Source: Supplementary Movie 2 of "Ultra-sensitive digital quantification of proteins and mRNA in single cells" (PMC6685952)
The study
The authors build a microfluidic device that counts protein and mRNA molecules in single mammalian cells and can be combined with live imaging. In one application they infect A549 cells (human lung epithelial line) with herpes simplex virus 1 (HSV-1) carrying a yellow fluorescent reporter, and compare reporter fluorescence with the amount of viral protein in each cell.

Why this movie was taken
It is a check on the behaviour of the reporter over time. The virus expresses ICP4-YFP, a fluorescently tagged viral transcription factor made early in infection, once the viral genome has entered the host nucleus. One panel: a field of many cells in a culture, with a greyscale transmitted-light image and YFP overlaid in yellow. The cells are most likely A549, but the movie description says only "infected cells". The virus dose, the time of infection relative to the first frame, the frame interval and the scale are not stated for this movie. There are 33 frames, with no printed clock or scale bar.

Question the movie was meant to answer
How does the ICP4-YFP signal of individual cells behave over time after exposure to the virus?

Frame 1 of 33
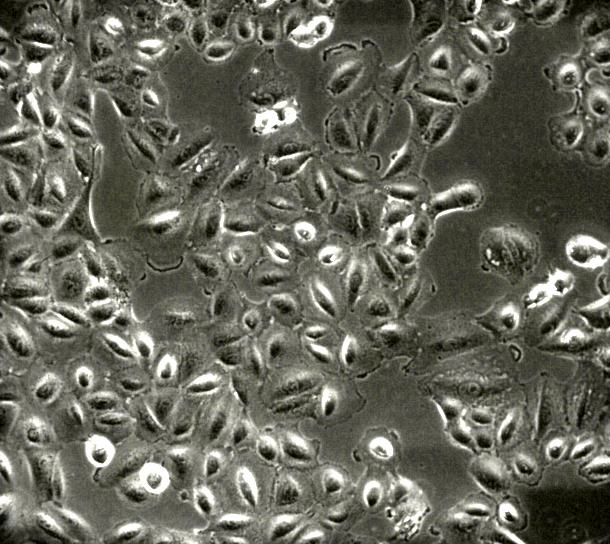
The cells form a patchy epithelial sheet, probably A549, and none yet shows clear ICP4-YFP, so any infection under way is still below the level this reporter can reveal. From other work, HSV-1 fuses with the host cell, and its capsid travels along microtubules to a nuclear pore and releases its DNA into the nucleus. There the incoming viral protein VP16, with host Oct-1 and HCF-1, switches on the immediate-early genes, including ICP4. ICP4 is made in the cytoplasm, returns to the nucleus, binds viral genomes and drives the later genes, while host defences such as PML bodies try to silence the same DNA. The YFP tag therefore reports a genome that has arrived and is being expressed, and the movie asks when, how strongly and in which cells that happens.

For now most cells look healthy: they are spread and spindle-shaped or polygonal, touch their neighbours, and extend thin lamellae with ruffled edges into the gaps. Several rounded, very refractile cells, some of them two-lobed, are probably in mitosis or just dividing, although a single frame cannot exclude detachment. Only one granular clump near the lower gap looks like debris or a dying cell. With no YFP, neither can be blamed on the virus. The dark nuclei with no signal could mean uninfected cells, genomes not yet expressed, or YFP too scarce to detect.

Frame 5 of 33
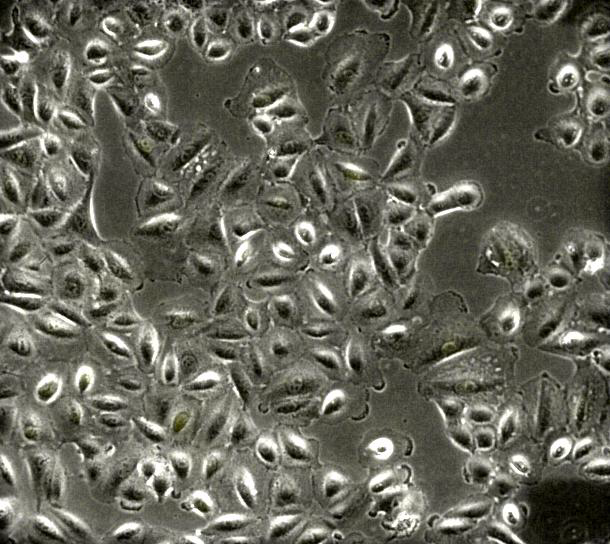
The first infected cells have begun making ICP4-YFP. In the large flat cell at the edge of the central gap, faint nuclear signal builds over the last few frames, and a few scattered cells, including a spindle-shaped one near the upper centre of the sheet, follow the same course; about two nuclei are detectable at frame 4 and six at frame 5. Nuclear signal fits ICP4's return to the nucleus to bind viral DNA. Most neighbours stay dark, and the positive cells are not clustered, as expected if input virus reached cells independently. Differences in genome number, arrival time or silencing could explain the stagger. The positive cells remain spread, so reporter expression precedes any visible damage.

Meanwhile the culture keeps proliferating. Near the lower right, a cell rounds up, splits and starts to flatten into two cells within the interval. At the lower left, two refractile spheres each split, one frame apart, and begin to spread, and several bright pairs elsewhere respread as daughters. The dividing cells show no clear YFP, so they are probably uninfected or not yet expressing.

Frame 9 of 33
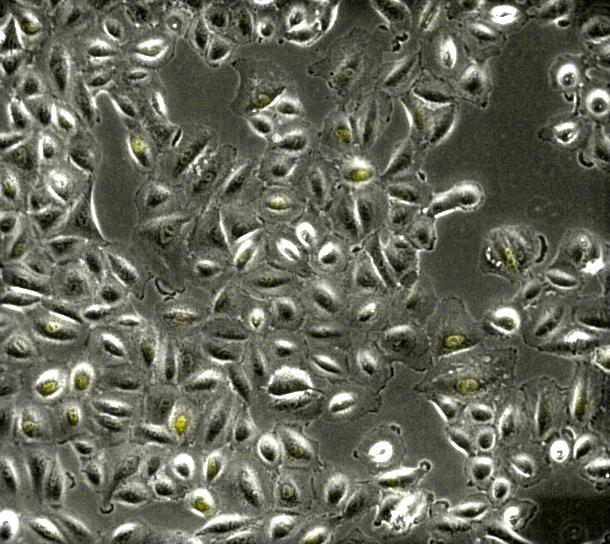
ICP4-YFP expression is now spreading through the population in two ways: cells that were already positive accumulate more, and new cells keep switching on. The spindle-shaped cell and both large flat cells beside the gap brighten steadily, while many previously dark cells across the sheet gain faint nuclear signal. New positives appear far apart rather than in rings around the first ones, which favours staggered starts from the original inoculum over cell-to-cell spread. Signal stays mainly nuclear; in the upper flat cell it is uneven, perhaps because ICP4 avoids nucleoli or gathers at viral genomes, but the resolution cannot decide.

The spindle-shaped cell also shortens and thickens as it brightens, so my remark that positive cells remain spread no longer holds for all. This could be early virus-induced loss of adhesion. Yet a large YFP-negative cell in the sheet contracts abruptly too, perhaps rounding for mitosis or detaching, so shape alone does not identify infection.

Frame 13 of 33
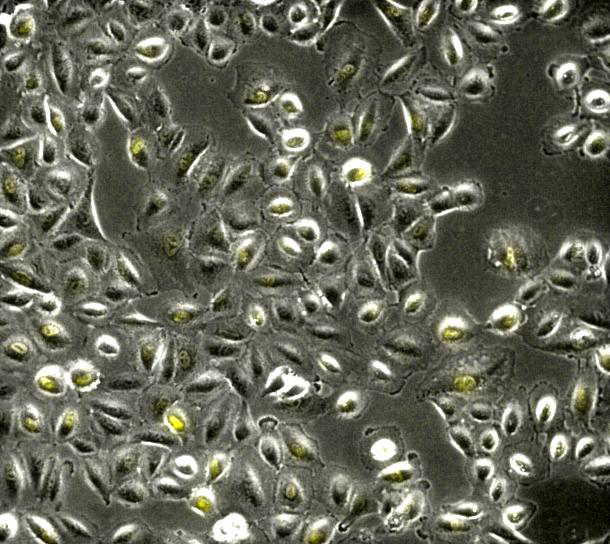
Infection now starts to reshape cells that express ICP4-YFP. The upper of the two flat cells beside the gap pulls in its lamella over successive frames and becomes a thicker, refractile body as its nuclear YFP rises, and a bright cell near the upper centre of the sheet rounds further. This fits HSV-1's cytopathic effect, known from other work, in which the infected cell reorganises its cytoskeleton and loosens its adhesions. The lower flat cell is about as YFP-rich yet stays spread, so reporter level alone does not set when a cell contracts. More dim nuclei keep appearing across the sheet.

Uninfected-looking cells still divide. The large YFP-negative cell I left undecided rounds fully and then splits into two lobes, so its contraction was most likely mitotic. Another in mid-sheet contracts, pinches in two and respreads within three frames. So far, mitotic rounding is quick and ends in two cells, whereas infected rounding is gradual and has not reversed.

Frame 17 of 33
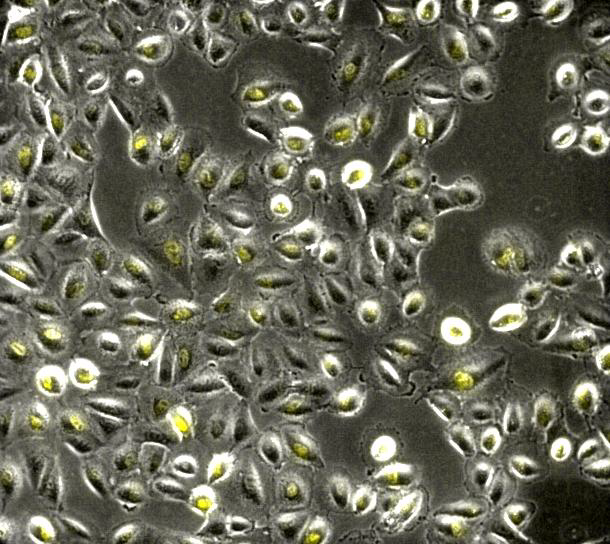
Infection has moved from scattered early expressers to much of the sheet, and more YFP-positive cells are losing their spread shape. The upper flat cell beside the gap completes its collapse over about two frames, becoming a refractile ball, while its lower neighbour keeps accumulating nuclear ICP4-YFP yet stays spread. A positive cell in mid-sheet also rounds, and the rounded positive pair in the lower left stays compact. None respreads, unlike dividing cells. This probably reflects cytoskeletal remodelling and weakening adhesion as infection progresses; rounding alone does not show death. Rounded cells are thicker and have bright phase halos, so their YFP cannot be compared directly with that of flat cells.

Many dim nuclei brighten while others first become detectable, so infected cells remain out of step. Division also continues: two refractile clumps, one in mid-sheet and one at the lower edge, flatten into spread cells. A cell beside the mid-sheet clump then gains YFP, but whether it is a daughter or a neighbour is unclear.

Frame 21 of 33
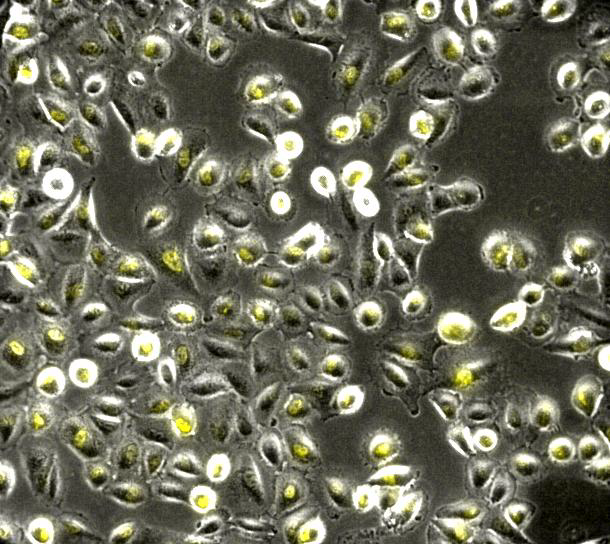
Infection now pushes more of the sheet from reporter expression into shape change. Several cells with nuclear ICP4-YFP pull in their lamellae and round, including one just above mid-sheet that becomes a refractile ball and others along the upper gaps, while many flat nuclei keep brightening. The lower flat cell beside the gap still resists contraction.

Its collapsed upper neighbour enters another phase: by the end it broadens, loses much of its phase halo and shows YFP across most of its body. A rounded cell in the lower gap also widens. This could be swelling, partial reattachment or, for the first cell, ICP4 outside the nucleus as reported late in infection; thickness and blur prevent a choice. My remark that infected rounding does not reverse was therefore too strong.

Three cells with little or no YFP, one at the left and two in mid-sheet, round within a few frames. Mitosis is likely, but none has clearly divided yet. Two had no detectable YFP beforehand; the third, which trails retraction fibres, carried a faint nuclear signal before it rounded, so it could be an infected cell early in expression.

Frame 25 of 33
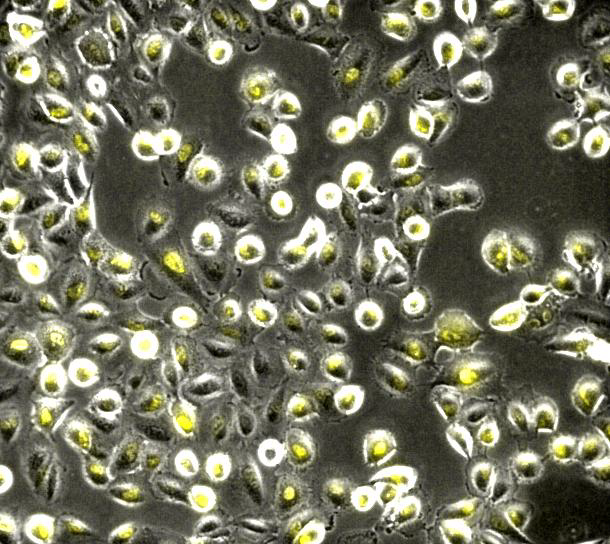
Infection is tightening its hold on cell shape across the sheet. In mid-sheet, two neighbours with nuclear ICP4-YFP draw in broad lamellae and become refractile balls over about three frames, and two smaller positive cells below them contract with ragged edges. Because retraction follows reporter expression at different times in each cell, it fits staggered cytopathic effect better than a culture-wide stress.

The collapsed cell beside the gap keeps flattening, and now has a drawn-out, angular edge with YFP across its body. Its angular edge favours partial reattachment over simple swelling, though membrane failure could also explain the lost halo. Its lower neighbour is still spread but looks more compact.

Two of the three rounded cells left open earlier prove mitotic: the left one and one in mid-sheet each split and respread within a few frames. The third stays spherical, perhaps delayed in mitosis or rounded by infection. Another dim cell lower in the sheet has just rounded, so cells with little or no visible ICP4 evidently still cycle.

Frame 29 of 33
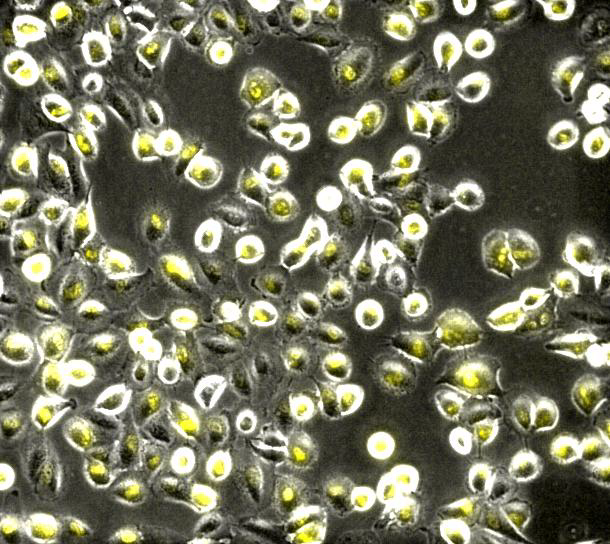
Infection now reaches a holdout. The lower flat cell beside the gap finally thickens, its margin bowing inward between the points that still grip. It carried strong ICP4-YFP long before this, so contraction probably depends on later viral steps or on adhesion rather than on reporter level alone. Its YFP also looks broader, but thickening could produce that. Nearby, a tapered cell with almost no YFP pulls in its tail and becomes a compact, refractile oval, so contraction is not confined to visible expressers. Rounding also reverses again: a positive ball above mid-sheet loses its halo and broadens over about two frames, and its YFP becomes easy to see once the halo is gone.

The dim cell that had just rounded divides and respreads, confirming mitosis. More surprising, two rounded cells, in the left sheet and upper middle, each become two-lobed. Both showed clear nuclear YFP before they became spheres, so the signal is not just a halo. They spent roughly six to eight frames rounded before this, against about three to five for YFP-negative dividers here, and neither pair has respread. An expressing cell may therefore enter mitosis but pass through it slowly. From other work, the viral protein ICP0 makes cell division stall in mitosis, perhaps through centromere damage or microtubule loss [PMC2882321]. Another positive cell near the lower gap balls up but has not split.

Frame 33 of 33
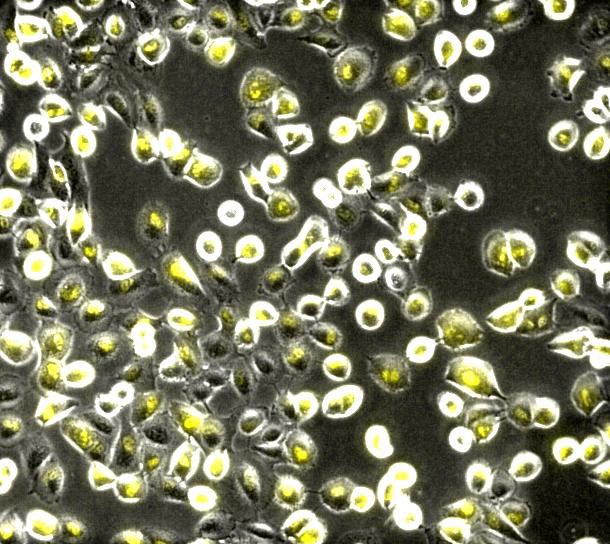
Infection completes the contraction of its late holdouts. The lower flat cell beside the gap loses its broad lamella and shrinks to a refractile body with one tapered tail. Its YFP-positive neighbour balls up over about two frames, and a dim tapered cell in mid-sheet also rounds. Two adjoining positive cells come to share one smooth outline, but a bright partition still partly divides them, so close packing as they round is likelier than virus-induced fusion.

Cells with little YFP still cycle: one in the lower mid-sheet blebs, divides and respreads, while another by the upper gap has just rounded. The sphere left open earlier, which had shown faint YFP, finally becomes two-lobed at frame 30, some eight to ten frames after rounding, and does not respread. A clearly YFP-positive sphere in the lower gap also becomes two-lobed, about six frames after balling up, but its lobes are unequal, so failed division or blebbing is possible. The earlier left pair remains compact. Infection thus may not block entry into mitosis, but it probably slows it, and recovery is unproven.

Overall, the culture shows staggered onset, then ICP4-YFP accumulation, usually before contraction, and little loss afterwards. The upper flat cell keeps a nearly constant signal over the last ten frames, and early expressers as a group slow their rise while late ones still climb. A snapshot of YFP therefore probably mixes time since expression began with differences in expression rate, and it does not by itself predict cell shape.

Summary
HSV-1 delivers its genome to the host nucleus, where immediate-early transcription makes ICP4. The tagged protein returns to the nucleus and, from other work, drives later viral genes. This movie reports expression, not entry itself. At frame 1 no cell shows clear ICP4-YFP and the epithelial sheet looks spread and healthy. About 6 nuclei are detectable at frame 5, about 30 at frame 9 and over 100 at frame 17. Early positives are spaced no closer than chance, which favours independent infections from the inoculum with different delays, though later spread between cells cannot be excluded.

From about frames 9–13, expressing cells begin to retract and round, and by frames 25–33 this affects much of the sheet, probably as viral cytopathic effect. Its timing varies: the upper flat cell beside the gap collapses by frame 17, its lower neighbour only by frame 33. Cells with little visible YFP meanwhile keep dividing and respreading. They need not be uninfected: in another HSV-1 study, 70% of dividing infected cells showed no further viral gene expression after mitosis [PMC5676043]. Real times cannot be given because the frame interval is unknown.

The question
ICP4-YFP starts at different times in different cells, rises over many frames, and then is largely kept. The upper flat cell shows this best once its halo has gone: its summed signal is nearly constant from frame 23 to 33. Among 22 early-starting nuclei that were not clipped, YFP rose by a median of 23% between frames 21–24 and 29–32, and one fell by more than 20%. Nuclei that started later rose 63% or more over the same period, and none fell that far. So the signal is persistent in nearly all cells and levels off in some early expressers, while most late expressers had not reached a plateau when the movie ended. This agrees with published single-cell traces of an ICP4-YFP virus, which rise to a peak, overshoot slightly and settle at a steady level [PMC7326776]. The brightest nuclei, including the lower flat cell from about frame 23, reach the display limit, so their plateaus cannot be judged, and rounding hides or thickens the signal.

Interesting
First, rounding can partly reverse. The upper flat cell is a refractile ball at frame 17 but broad at frame 25, with YFP across its body, and a second positive cell above mid-sheet does the same around frames 26–28. The shape change is clear; reattachment, swelling or membrane failure could explain it. A membrane dye, a death dye and a nuclear marker, imaged confocally, would separate these and test whether ICP4 leaves the nucleus.

Second, cells that expressed ICP4-YFP before rounding become two-lobed (frames 26–32) after about six to ten frames as spheres, against three to five for YFP-negative dividers, and none respreads. Few cells were followed, but this suggests slowed or failed mitosis, as known for ICP0 [PMC2882321]. A histone marker and cell-cycle reporter, with mock infection, would test it.

Third, two adjoining positive cells share one smooth outline at frame 33, with a partition still partly visible, so overlap is likelier than fusion. Mixing cells carrying different cytoplasmic dyes would show whether contents merge.

